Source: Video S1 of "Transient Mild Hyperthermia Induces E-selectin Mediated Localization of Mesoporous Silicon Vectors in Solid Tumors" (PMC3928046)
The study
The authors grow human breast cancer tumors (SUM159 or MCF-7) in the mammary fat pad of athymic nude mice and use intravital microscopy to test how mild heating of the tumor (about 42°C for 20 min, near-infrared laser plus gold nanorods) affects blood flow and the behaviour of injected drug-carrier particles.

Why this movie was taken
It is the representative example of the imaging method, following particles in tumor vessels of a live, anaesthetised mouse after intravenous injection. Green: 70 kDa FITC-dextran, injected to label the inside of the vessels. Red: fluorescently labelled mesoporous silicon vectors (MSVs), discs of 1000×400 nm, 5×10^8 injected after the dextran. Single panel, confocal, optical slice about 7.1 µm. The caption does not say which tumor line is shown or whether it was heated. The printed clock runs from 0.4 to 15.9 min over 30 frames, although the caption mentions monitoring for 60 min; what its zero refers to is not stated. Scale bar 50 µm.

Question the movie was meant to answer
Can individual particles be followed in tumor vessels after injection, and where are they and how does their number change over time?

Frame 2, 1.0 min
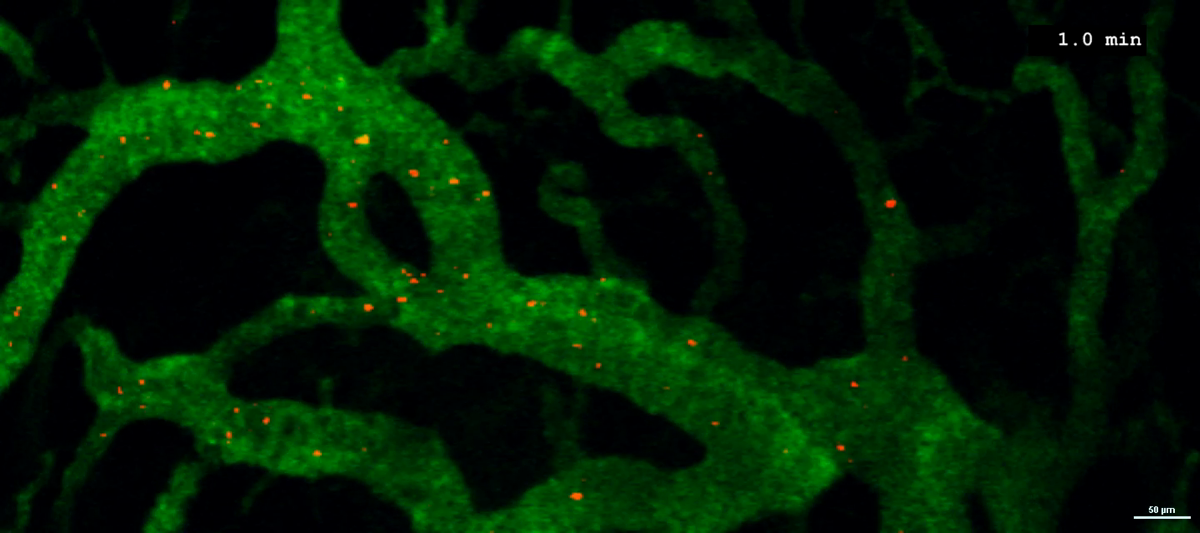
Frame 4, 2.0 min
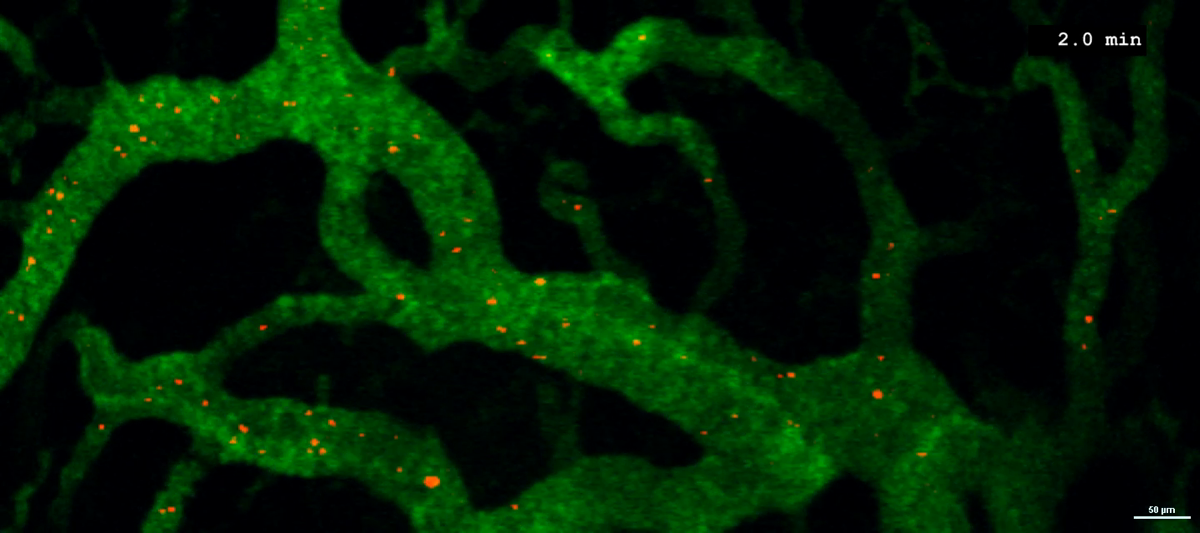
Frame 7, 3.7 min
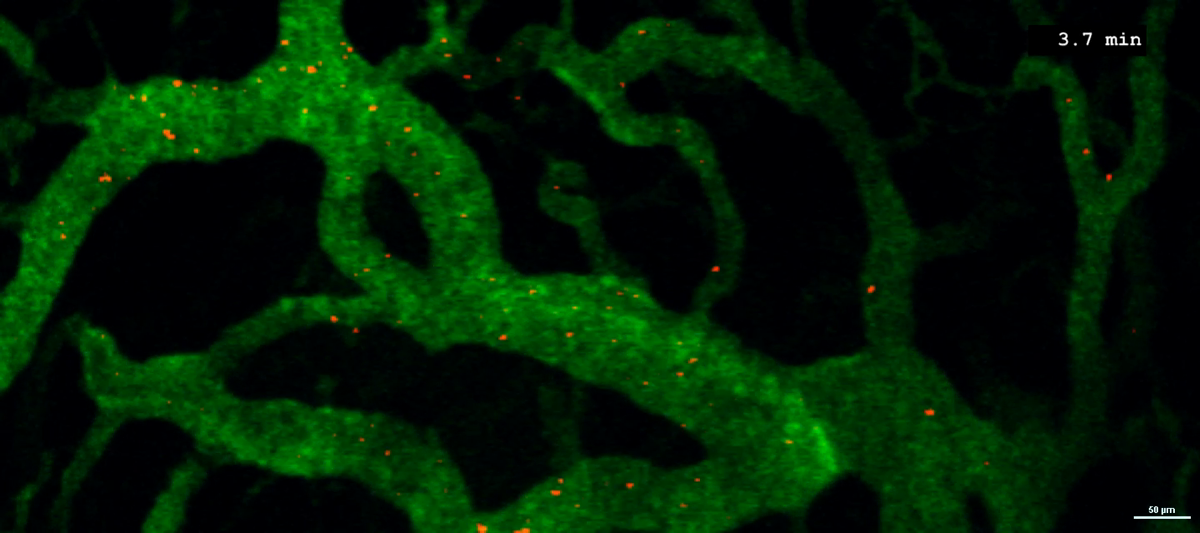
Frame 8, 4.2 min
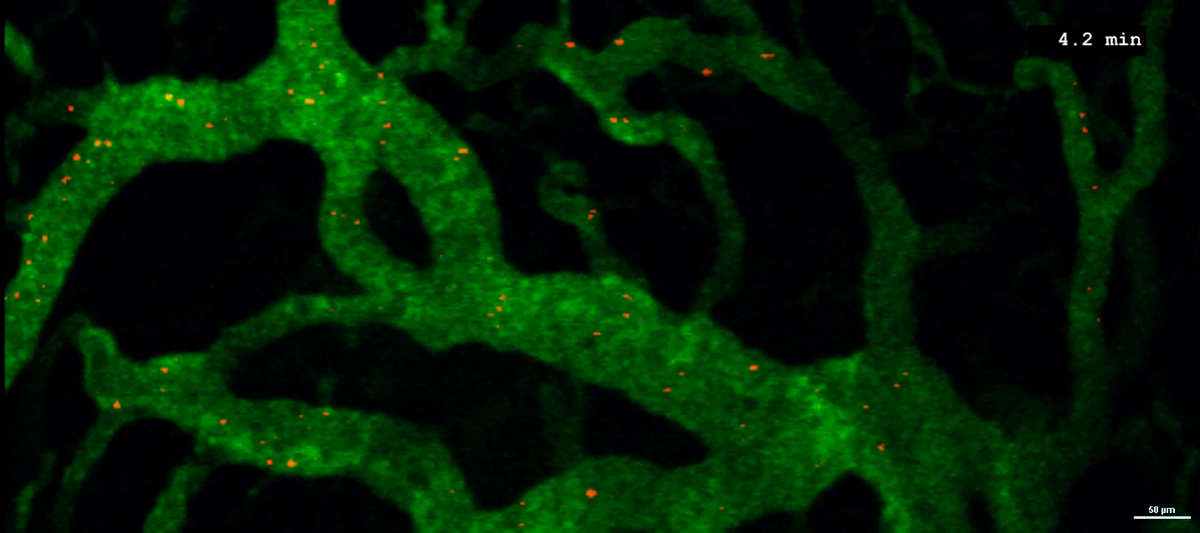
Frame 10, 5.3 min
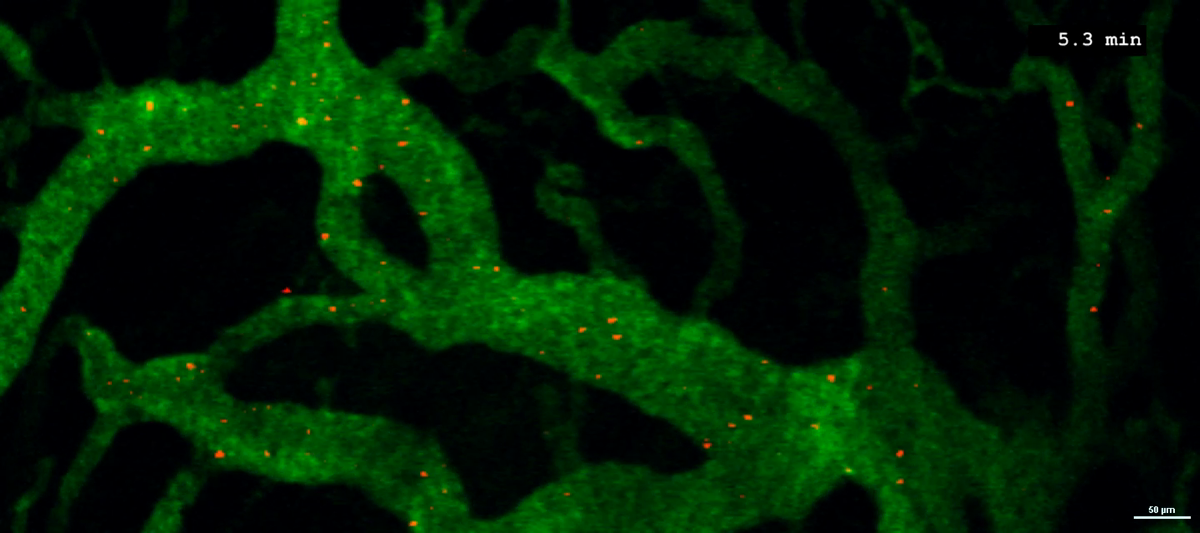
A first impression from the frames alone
Lasting arrests begin late, after the peak in circulating discs. Seen: detected discs peak near 2.0 min, yet spots that last to the end begin at about 5.8 min (hooked branch), 6.9 min (forked vessel, inner limb), 8.5-9.1 min (thin branch and outer limb), 11.2 min (island tip) and 12.7 min (second thin-branch site). No lasting arrest is clear in the first five minutes. Inference: if each passing disc had a constant chance of sticking, more captures would be expected early. A changing protein coat on the discs, discs carried by leukocytes, endothelial activation (including by imaging light) or slowing flow could raise the capture probability. The events are few, so chance, detachment or focus drift remains possible.

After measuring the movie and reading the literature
Drug-carrier discs may stick late, evidence thin
In one tumor field, the six drug-carrier spots that stayed stuck to the end first appeared about 5 minutes or more into the movie although more were circulating earlier, but six clustered events and an unusual few minutes around injection cannot show that sticking became more likely.

A test the claim needs, captures per disc passing, cannot be run: frames are half a minute apart. A test that could be run went against a steady rise: from frame 8 on, the six onsets fit a constant chance per visible disc (P 0.24-0.63).

What is seen. Silicon discs stream through the vessels of one tumor field and a few come to rest. All 6 of the first reader's 6 resting places are real, starting at frames 11, 11-13, 16-18, 17, 21 and 24; long runs at one place far exceed shuffled order. Spot numbers are highest in frames 2-8 and fall by about 40%. At the standard threshold no site filled in five of six frames begins in frames 2-10 (0 of 8), while pasted real traces are recovered there 125 of 125 times.

How firm it is. At a lower threshold 2 of the 6, the hook and the fork's inner limb, begin at frame 9, 4.7 min, and the hook has faint red at frames 4-5. If sticking simply followed visible discs, no onset in frames 2-10 has a chance of 0.03 for six sites, 0.05 if any one is dropped, 0.07-0.08 with the lower-threshold onsets and 0.09-0.18 if each vessel counts once. Adding intermittent sites makes it smaller (0.004-0.03), but those are less independent. The cutoff was chosen after looking.

The early minutes differ otherwise too. The large junction is dim and an upper arc bright until about frames 7-9, after which the picture drifts slowly. A brief change of flow or dye mixing at injection is my inference; focus change is not excluded. Two sites appear abruptly, as captures should; two have weak red beforehand.

Video S2 is the same field after 60 min. Only 2 of 6 end sites are still occupied, more than the 3% expected by chance, and 7-9 of 11 S2 sites look new. Sticking seems slow and partly reversible, or the slice moved.

The paper plots total discs over time and counts adherent ones at 55-60 min, without arrest onsets. Nearest outside work, PMC4168002, shows a plasma coat changes adhesion in a material-dependent direction; nothing here tests it.

Verdict: late onsets confirmed, 'none in five minutes' borderline, higher capture later unproven (about 15%), mechanism untested. Video-rate counts in several animals, with a second dose in another colour, would decide.

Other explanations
(1) Capture probability per disc truly rises (coat, leukocytes, endothelial activation, slowing flow): about 15-20%. For: 0 of 6 onsets in frames 2-10, which held 43-45% of exposure. Against: 2 of 6 begin at frame 9 at lower threshold; no trend from frame 8. The needed tests (flux, leukocyte label, coated discs, second dose, unlit field) cannot be run: frames are 0.54 min apart and there are no such movies. For plasma coat, PMC4168002 reports reduced adhesion for PLGA but higher adhesion in blood than buffer for polystyrene and silica spheres, so direction depends on material.

(2) Slow focus drift brings already stuck discs into the 7.1 um slice: about 10% as main cause, likely for some sites. For: green pattern drifts and the fork brightens late around several sites; hook and inner limb have weak red before onset (up to 40 and 77 in the five frames before). Against: outer limb and thin branch jump from R<=5 to 205 between frames; in-plane shift <=1.5 px. There is no z-stack, so this is not excluded.

(3) Survival bias: about 5%. Detachment by 60 min is likely, but no >=5-of-6-frame arrest of any fate starts before frame 9.

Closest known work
Nearest: PMC3928046 (source, opened): same particles and field; fall in total discs and adherent discs at 60 min. Left as new: onset times of individual arrests in one field, and the S1-S2 match; a rising capture chance is not established.
PMC4168002 (opened, keyword passages): plasma coat changes adhesion of ligand-coated particles, reduced for PLGA but not silica or polystyrene; flow chamber, no capture clock in vivo.
PMC5217161 (opened, keyword passages): targeted particles in inflamed mesentery and flow chambers; adhesion varies with receptor expression over hours; no delayed arrest in passages read.
PMC4927593 (opened, keyword passages): quantum dots in tumor vessels under heating; no arrest onset in passages read.
The group's earlier plateloid-particle and intravital modelling papers were searched for but did not appear, so earlier kinetics cannot be excluded.

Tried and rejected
Missed early arrests at ordinary brightness: rejected, 125/125 injected traces recovered. In-plane drift: at most 1.5 px. Three-frame tracks starting in frames 3-6: no more frequent than shuffled order at the loose radius, not counted as arrests. Occupancy test a check returned no output and was rerun as a check. Sudden focus jump as sole cause: not supported, onsets spread over frames 9-24 and two are abrupt. Progressive rise in capture after frame 8: not supported. Flux not measurable at 0.54 min per frame.

